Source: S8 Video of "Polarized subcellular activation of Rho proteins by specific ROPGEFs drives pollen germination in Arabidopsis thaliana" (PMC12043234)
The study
The authors ask which ROPGEFs (activators of the small GTPases called ROPs) act when a pollen grain germinates, meaning when its vegetative cell, which encloses two sperm cells, pushes out a pollen tube. They use mutants and live imaging of tagged proteins in pollen germinated in vitro.

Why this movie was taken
It belongs to a set testing which parts of the GEF proteins matter for their localization. GEFs have a conserved catalytic PRONE domain flanked by variable N- and C-terminal regions. Here GEF9 lacks its N-terminal region (GEF9ΔN). It is tagged with the yellow fluorescent protein mCitrine, driven by the GEF9 promoter, in wild-type (Col-0) plants. Yellow shows where the truncated protein is. Single-panel confocal movie of pollen on solid germination medium at 22 °C, one image every 30 s. The printed clock runs from -15.0 to 5.0 min; time 0 is defined as the first frame with a visibly emerged pollen tube. Scale bar 10 µm.

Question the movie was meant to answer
Where in the pollen grain is GEF9 without its N-terminal region, and does its distribution change over time?

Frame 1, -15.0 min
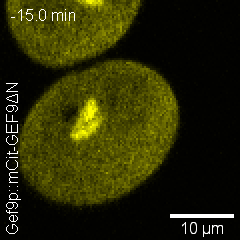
The pollen grain is a cell within a cell: a large vegetative cell encloses two sperm cells, which usually lie against the lobed vegetative nucleus. To germinate, the vegetative cell must choose one site on its surface and direct secretion and wall loosening there. ROP GTPases at the plasma membrane organize this polarity, and GEFs switch them on by catalysing GDP-for-GTP exchange through the PRONE domain. Where a GEF sits therefore helps decide where ROP becomes active. Removing GEF9's N-terminal region while keeping PRONE and the C-terminus tests whether that region governs where the protein goes.

Fifteen minutes before tube emergence, the grain is an intact, smooth ellipse with no bulge. GEF9ΔN fills the vegetative cytoplasm and is strongly concentrated in one angular central body about 6–7 µm long, most likely the vegetative nucleus, though no nuclear marker confirms this. The neighbouring grain has a similar bright body, so this is not peculiar to one cell. The small dark pocket beside it excludes the protein and could be a sperm cell or a vacuole. The periphery carries no distinct membrane rim or focused patch, only a slightly stronger, broad cytoplasmic signal along one side, so GEF9ΔN does not yet mark a germination site.

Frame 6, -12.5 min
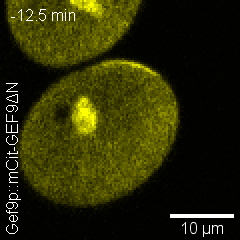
The vegetative cell is now breaking symmetry at its surface: GEF9ΔN is collecting in one cortical domain, about 12 minutes before a tube emerges. Faint enrichment starts by about -13.5 min and sharpens into a thin arc roughly 8–9 µm long, brightest at its flank away from the neighbouring grain. The outline there stays smooth, so this is not protein filling a bulge. The thinness of the arc suggests binding at the plasma membrane, probably from the cytoplasmic pool, perhaps through PRONE contact with ROP and reinforced by feedback from active ROP. GEF9 therefore does not strictly need its N-terminus to become polarized, though this movie cannot show whether recruitment is normal in strength or timing. Whether this domain marks the tube site remains to be seen.

The putative vegetative nucleus goes from elongated to compact while staying bright, through reshaping or rotation in the optical plane. The dark pocket stays beside it, suggesting the two are associated.

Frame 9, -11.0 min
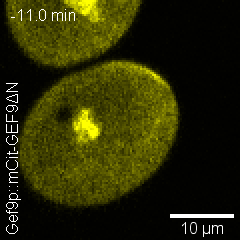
The GEF9ΔN domain is polarized but not yet fixed: over 1.5 minutes its peak slides almost 4 µm along the cortex, away from the neighbouring grain, and the centre of the whole arc moves about 2 µm the same way. The near end of the arc fades while the far flank brightens until about -11.5 min, the strongest cortical signal so far, then drops by roughly a third. The outline stays smooth, so the vegetative cell is still choosing a site rather than growing there. Sideways drift like this probably reflects turnover, with GEF9ΔN leaving the membrane at one edge and binding from the cytoplasm at the other. In other polarizing cells, GTPase patches wander this way when positive feedback competes with inactivation. Slight tilting of the grain relative to the optical plane could contribute.

The putative vegetative nucleus becomes distinctly lobed and shifts about 1.5 µm away from the patch side, still bright. Its lobed shape supports the nuclear identification. The dark pocket hardly moves with it, which weakens the earlier suggestion that the two are physically associated.

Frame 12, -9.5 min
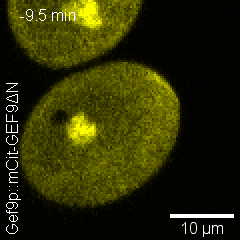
The GEF9ΔN domain shrinks toward its far flank while losing strength, so the vegetative cell has a polarity bias but no locked site. Its brightest point moves less than about half a micron, but the old near flank falls back to the cytoplasmic level, which carries the centre of the arc almost 4 µm away from the neighbouring grain, far more than the 0.2 µm that the grain itself shifts. The arc is dimmest around -10.0 min and remains weaker at -9.5 min than at -11.0 min. Membrane release probably outpaces new binding for now. Weak feedback through active ROP could explain that, but so could a domain sliding partly out of the optical plane. The cytoplasm beneath this side stays somewhat richer in GEF9ΔN than the centre, and no outgrowth is seen.

The putative vegetative nucleus becomes more compact and, still bright, moves just under 1 µm farther from the patch. The dark pocket now shifts with it, so association between them is plausible again, although shared cytoplasmic movement would look the same.

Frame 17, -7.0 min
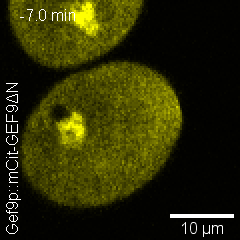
The GEF9ΔN domain travels about 6–7 µm along the cortex to the end of the grain's long axis and slightly past it, fading as it goes. It covers most of that distance by -8.0 min, creeps on more slowly, and at -7.0 min is only a trace about 4 µm long, while the old position on the shoulder is at the cytoplasmic level. This is much farther than the grain's own shift of under half a micron, so drift of the whole grain cannot explain it, though a slow roll could add to it: the cell's edge on the shoulder is now less sharp than before. The broad cytoplasmic zone behind this end becomes richer as the rim weakens. GEF9ΔN is probably exchanging between that pool and the membrane without enough feedback to build a strong patch, though part of the domain may lie out of focus. No bulge is visible.

The putative vegetative nucleus moves another 1.5 µm or so from the domain and now abuts the dark pocket, which does not travel with it. A notch in the nucleus appears first and then looks like a dim central hole, probably cytoplasm between folding lobes; a nucleolus that excludes the protein is an alternative.

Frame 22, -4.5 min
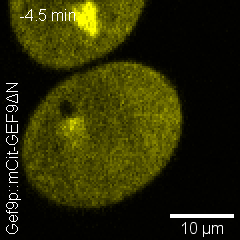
GEF9ΔN loses its visible cortical arc at the end of the grain, but the grain seems to be turning in the optical plane at the same time, so the vegetative cell may not have lost its polarity. The arc brightens briefly at -6.5 to -6.0 min, is almost gone by -5.5 min, and no membrane peak stands out at the end at -4.5 min. The cytoplasmic zone there remains richer than the centre but declines by about a tenth between -5.5 and -4.5 min. The smooth outline shows no outgrowth. Release from the membrane faster than rebinding would explain the loss, but so would a patch carried out of focus.

The putative vegetative nucleus dims strongly and shows a smaller bright section, with a partial recovery around -5.5 min. The neighbour's nucleus and this grain's own cytoplasm keep their signal, which argues against bleaching, and the rebound argues against steady export. Together with the paler end zone and the dark pocket's 1.3 µm shift toward the neighbouring grain, this points to a roll or focus change of this one grain, though some export remains possible.

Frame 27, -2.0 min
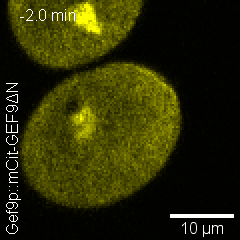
A GEF9ΔN domain reappears at the cortex of the vegetative cell about two minutes before the defined time of tube emergence, so the earlier loss did not end polarization. A faint rim shows on the shoulder between the neighbour-facing side and the end of the grain from about -3.5 min. It brightens abruptly at -2.5 min to a little over half the strength of the first arc, then weakens but still spans about 8 µm, from shoulder to corner, at -2.0 min. This is back near the shoulder the first domain had left, while the cytoplasm near the grain's end stays enriched. The cell's edge there had become blurred and is sharp again by -3.0 to -2.5 min, so the grain has turned back toward its earlier orientation. The domain may therefore have re-entered the optical plane; fresh binding from the pool within 30 s is equally possible. No clear bulge is visible.

The putative vegetative nucleus partly regains signal from -3.5 min, becomes lobed and moves nearly 2 µm toward the domain side, favouring a focus change over lasting export. The dark pocket follows about half as far.

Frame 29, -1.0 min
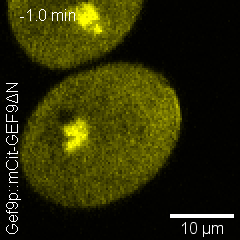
The vegetative cell's visible GEF9ΔN domain contracts from the shoulder to the end of the grain about a minute before the defined time of tube emergence. At -2.0 min the rim ran from the shoulder to the corner; by -1.5 min the shoulder part is gone and only a trace remains at the corner, and by -1.0 min a thin rim about 4 µm long lies there, its centre roughly 6 µm from that of the previous arc. This repeats the earlier shift from shoulder to end. GEF9ΔN may be leaving one stretch of membrane while it persists or rebinds at the other, fed by the still-enriched cytoplasm behind this end. The edge on the shoulder blurs again as its rim disappears, however, so a surface tilting out of the optical plane explains part of the change. The shoulder is slightly flatter beside this corner, by only a fifth of a micron or so, and there is no definite bulge.

The putative vegetative nucleus returns to high brightness, further favouring a focus change over lasting export of GEF9ΔN. It retreats about 2.4 µm from the domain, and the dark pocket moves about 2 µm the same way, consistent with physical association or shared cytoplasmic flow.

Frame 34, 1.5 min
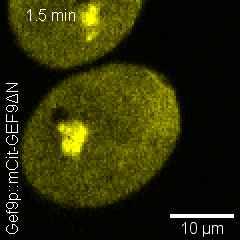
The vegetative cell has reached its defined time of tube emergence, yet GEF9ΔN has still not settled into one stable membrane domain. A faint rim stays at the corner near the grain's end through 0.0 min, strengthens around the end at 0.5 min, and is back on the shoulder by 1.5 min as a thin line about 4–5 µm long, some 5 µm from its -1.0 min position. The wall there is flatter and the end beside it blunter, a subtle shape change that could be the start of outgrowth, but this plane shows no clear tube advancing. The cytoplasm behind this end becomes visibly richer in GEF9ΔN than the grain's centre, so the steadier polarity lies in that pool. Secretion may be concentrating material there, with weak, fast exchange at the membrane.

The putative vegetative nucleus dims briefly, then appears larger and brighter by 0.5 min with little net movement. Its notch narrows to a small hole, favouring folding lobes over a nucleolus.

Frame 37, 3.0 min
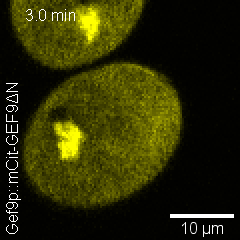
Three minutes after the defined emergence time, the vegetative cell still shows no locked GEF9ΔN domain. The shoulder rim fades by 2.0 min, and only a faint line is visible at 3.0 min, about 2–3 µm nearer the neighbouring grain, opposite to the grain's slight drift. Membrane binding in this plane is therefore weak and short-lived. Too little local ROP feedback to hold the protein in place is one possible reason, but nothing here reports ROP activity, and a domain lying outside the optical plane could look the same; the blurred cell edge by the corner suggests that the surface still slopes away there.

The cytoplasm behind the end stays enriched, but the zone becomes broader and less concentrated against the wall, as if the pool is mixing inward. The end looks rounder again while the shoulder stays slightly flattened, so the blunt end at 1.5 min was not the start of steady outgrowth. Any tube is either very small or out of this plane.

The putative vegetative nucleus stays bright and retreats just under 1 µm. Its central hole closes and a side notch appears, again favouring folding lobes, while the dark pocket barely moves.

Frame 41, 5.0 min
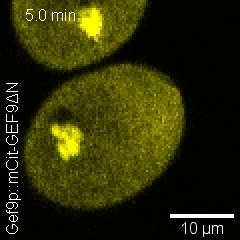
The vegetative cell rebuilds a weak GEF9ΔN domain on the shoulder, then loses it, so the movie ends without a stable membrane patch. The faint line strengthens from 3.5 min and spans roughly 5 µm at 4.0 to 4.5 min, slightly nearer the grain's end, then merges with the cytoplasm by 5.0 min. Membrane exchange or a shift of focus could each explain this. The end cytoplasm stays enriched, so the bias in that pool outlasts each cortical domain.

The corner beside the flat shoulder and the end of the grain push outward by about 0.3–0.4 µm between 4.5 and 5.0 min, when no bright rim is there to exaggerate the edge. This could be incipient outgrowth or a further roll of the grain. No tube shaft appears, whereas in the full-length GEF9 movie of this set the protrusion is already about 4 µm long within a minute of time 0.

The putative vegetative nucleus stays bright and extends one lobe beside a deepening notch. The dark pocket has kept within about 3–4.5 µm of it, centre to centre, throughout the movie while both moved, so loose association is plausible. One sperm cell is normally linked to this nucleus by a thin projection [PMC11286290], but the pocket is not identified.

Overall, GEF9ΔN can polarize without its N-terminus, but only transiently here. Full-length GEF9 is also transient at the cortex in its own movie, so transience alone does not show a defect.

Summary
To germinate, the vegetative cell must choose one surface site for secretion and wall loosening, and GEFs mark such sites by activating ROP. At -15.0 min GEF9ΔN fills the cytoplasm and concentrates in a lobed body, probably the vegetative nucleus, with no cortical focus. From about -13.5 min it gathers in a cortical arc on one shoulder of the grain, strongest at -11.5 min. The arc moves toward the grain's end, weakens, brightens briefly at -6.5 to -6.0 min and is almost gone by -5.5 min. A moderately strong shoulder arc returns at -2.5 min, followed by weak domains at -1.0, 0.5 to 1.5 and 3.5 to 4.5 min, switching between shoulder and end, and none at 5.0 min. The cytoplasm behind this region stays enriched throughout. Membrane exchange with limited ROP feedback would fit, but ROP activity is not reported here. From about -5.5 min some losses and returns coincide with changes in the nucleus, dark pocket and sharpness of the cell's edge, as if the grain were rolling, so part of the flicker is probably optical. The shoulder flattens slightly and the corner beside it moves out by about 0.4 µm at the end, but no tube shaft appears in this plane, despite the defined emergence at 0 min.

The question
The movie answers this partly. GEF9ΔN is found in the cytoplasm, most strongly in the probable vegetative nucleus, and intermittently at the cortex of one side. Its distribution does change: there is no focus at -15.0 min, an arc at -12.5 to -9.5 min, none clear at -4.5 min, a thin rim at 1.5 min, and only enriched cytoplasm at 5.0 min. The N-terminus is therefore not strictly required for polarization. In the separate movie of full-length GEF9, the arc is also transient, from about -6.5 to -4.0 min, but it appears as a single episode and a tube then emerges in the same region. The ΔN domain appears earlier and wanders more in this grain; one grain of each cannot show that this is caused by the truncation. Nor does this movie show that the domain marks the tube site, because no clear tube is seen in this single plane of one fully imaged grain.

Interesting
1. The probable vegetative nucleus accumulates GEF9ΔN, in the neighbouring grain too. The body is about 2 to 3 times as bright as the grain's interior, against about 1.4 to 1.7 times in the full-length GEF9 movie, so truncation may increase nuclear entry or retention, for example by exposing an import signal or removing an export or cytoplasmic-retention signal. I am confident of the accumulation, less so of the compartment and the difference, since brightness depends on focus. Test with a nuclear marker, many grains of both constructs, free mCitrine and export inhibitors.

2. The cytoplasmic bias outlasts every cortical domain. It could be a reservoir of vesicle-associated GEF9ΔN, or simply organelle-poor cytoplasm; in other work vesicle-associated ARO1 polarizes in the grain before germination [PMC4404733]. I am confident of the enrichment, not its cause. Test with an inert cytosolic fluorophore, secretory vesicle markers and brefeldin A.

3. The nucleus moves about 4.5 µm away from the polarized side, relative to the grain, by 5.0 min, while the dark pocket moves less than 2 µm but stays beside it. Cytoskeletal remodelling or cytoplasmic flow could displace the nucleus before any entry into a tube; rolling of the grain could add to it. I am fairly sure of the in-plane movement, unsure of its link to polarity. Test with 3D imaging of nuclear, sperm-cell and actin markers, plus latrunculin B.

